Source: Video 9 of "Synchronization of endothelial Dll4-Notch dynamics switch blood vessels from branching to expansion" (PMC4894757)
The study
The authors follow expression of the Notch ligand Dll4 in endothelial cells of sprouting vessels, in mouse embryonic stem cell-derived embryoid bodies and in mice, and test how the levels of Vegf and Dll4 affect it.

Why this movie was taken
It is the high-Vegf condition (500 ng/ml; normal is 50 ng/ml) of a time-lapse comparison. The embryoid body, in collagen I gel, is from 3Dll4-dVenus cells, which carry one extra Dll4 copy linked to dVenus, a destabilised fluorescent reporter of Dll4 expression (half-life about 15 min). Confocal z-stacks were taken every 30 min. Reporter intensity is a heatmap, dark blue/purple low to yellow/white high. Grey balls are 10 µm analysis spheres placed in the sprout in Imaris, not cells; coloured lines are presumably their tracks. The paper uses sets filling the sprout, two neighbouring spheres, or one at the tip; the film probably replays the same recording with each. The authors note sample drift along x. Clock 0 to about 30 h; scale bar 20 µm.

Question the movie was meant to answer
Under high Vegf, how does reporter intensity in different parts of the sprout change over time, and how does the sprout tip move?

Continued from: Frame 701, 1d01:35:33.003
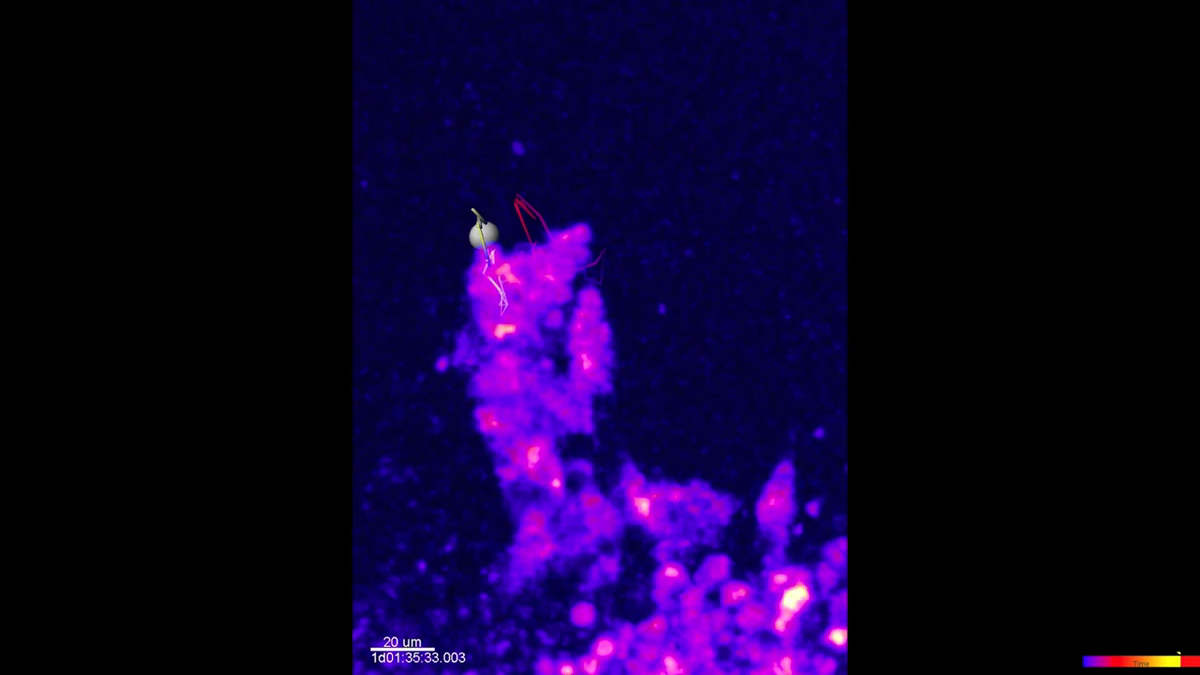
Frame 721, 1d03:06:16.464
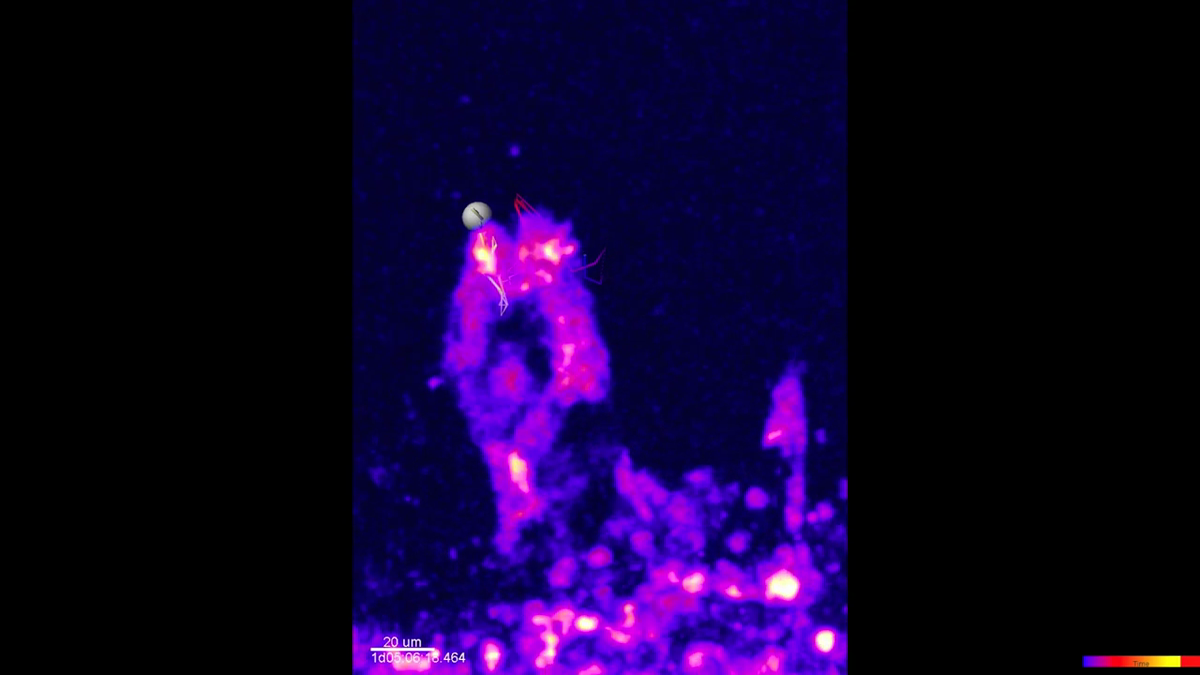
The leading cell on the marked side slips back and reaches out again with high Dll4 just behind it, then briefly outruns that expression. The tip drops about 9 µm by 26 h, regains roughly 12 µm by 27 h, creeps outward to 28 h and then slips slightly, netting about 6 µm.

An intense Dll4 focus lies only 5-11 µm behind the tip during the retreat at 26 h and through the new advance at 26.5-27 h. By 28 h the tip has drawn ahead, several micrometres beyond visible reporter, probably as a protrusion with little Dll4, and the bright band is about 25-30 µm back, though sphere placement could contribute. By 29 h reporter-rich cells have closed most of that gap and a peak again lies about 12 µm behind. High Dll4 near the front thus accompanies retreat, advance and standstill within three hours, so it neither stops nor ensures movement; cells moving up behind the protrusion, or newly switched-on Dll4 there, could explain the return.

The head meanwhile stretches into two columns joined at the front around a gap. Both fronts express Dll4 strongly, so neither side stands out as the sole leader.

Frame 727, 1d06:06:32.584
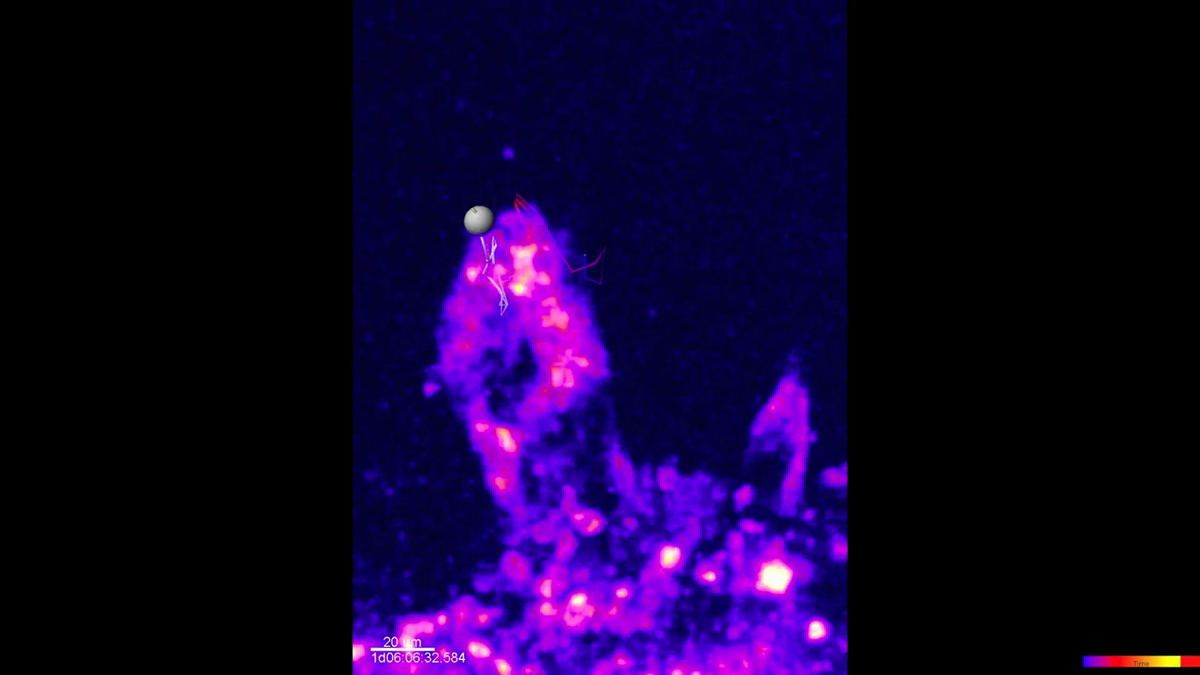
The marked tip cell loses its slight advantage as the head's two columns close up at the front. The tip slips back about 3 µm by 29.5 h and regains about half by 30 h, too little to call an advance. The notch and forward gap between the columns fill, leaving openings lower down, while the strand side tapers to a front about 6 µm ahead. Probably the cells are re-forming contacts and pulling together, so the lead changes sides again.

Dll4 is most concentrated immediately behind the marked tip at 29.5 h, as it slips. By 30 h only a small spot remains there, about 17 µm behind, and the strongest expression lies toward the strand side. Peak Dll4 at the front therefore again fails to bring advance, though local inhibition and cell rearrangement could each explain its loss.

The persistent stalk foci also move roughly 8-10 µm toward the head, more than the base shifts, suggesting the stalk cells are migrating or being pulled forward.

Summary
In sprouting vessels, Vegf raises Dll4, and Dll4 activates Notch in neighbouring cells, which normally lowers their Dll4 and helps tip and stalk cells diverge. Here, under tenfold Vegf, one recording is shown with three sets of spheres, and also without any in the film's opening. The sprout starts as a tapered column with patchy Dll4 and a weakly expressing front. Two branches compete at 4-7 h, then merge into a blunt head by 9-11 h. A side strand breaks by 15 h, relinks from 16 h and folds in by 19 h; later links to the basal cluster also fail, by 24.5 and 28 h. By 30 h the head is broad, on a narrow stalk. Dll4 pulses: strong behind the tip at 1-3 h and at the fork's base at 5-9 h, low throughout at 11-17 h, then in the head at 18 h, the stalk by 21-22 h, and the head again from 26 h with stalk and flank by 28-29 h. Probably many Vegf-driven cells stay motile and none holds the lead, so the sprout remodels more than it invades.

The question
Dll4 fluctuates throughout the sprout and is not confined to the tip. Read without spheres, the two neighbouring regions about 10 µm apart rise and fall together (correlation about 0.7 over 30 h), but their half-hour steps hardly match, and regions 20-60 µm further back show no positive correlation. Synchrony is therefore local, about a cell's length, so a single cell spanning both regions could explain it; head and stalk peak at different times. The tip advances about 19 µm by 5 h, loses most of it by 8 h, reaches its lowest point at 20 h, then recovers in bursts to just short of its early peak. Strong Dll4 lies near the front during retreat (18 and 26 h) and advance (26.5-27 h), so it predicts neither. No membranes are marked and the heatmap saturates. Stalling is not inevitable at high Vegf: in another of the paper's high-Vegf films (Video 14) the tip advances more than 100 µm.

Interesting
The side strand repeatedly parts and rejoins, sometimes within an hour or two. Opposing traction may overload weak junctions. I am confident of the remodelling, less so of each break, because low Dll4 could hide a bridge. A membrane label with VE-cadherin imaging, laser cutting and myosin inhibition would test this.

A cell at the embryoid body's edge extends a long process from 24.5 to 28.5 h, then bunches forward with only modest Dll4. Single-cell invasion may need less Dll4, or escape contact-dependent Notch signalling. The movement is clear, but the cell's identity and the cause are not. An endothelial marker, a Notch activity reporter and mosaic Dll4 loss would help.

Bright rounded bodies accumulate at the base, and the brightest stays near saturation from 24.5 to 30 h, over twenty reporter half-lives. Similar bodies appear at normal Vegf (Video 7), so they need not reflect the high dose. They could be dying, autofluorescent cells or cells sustaining Dll4; I favour death, weakly. Caspase and viability dyes, reporter-free controls and a translation block, under which true dVenus should decay, would separate these.

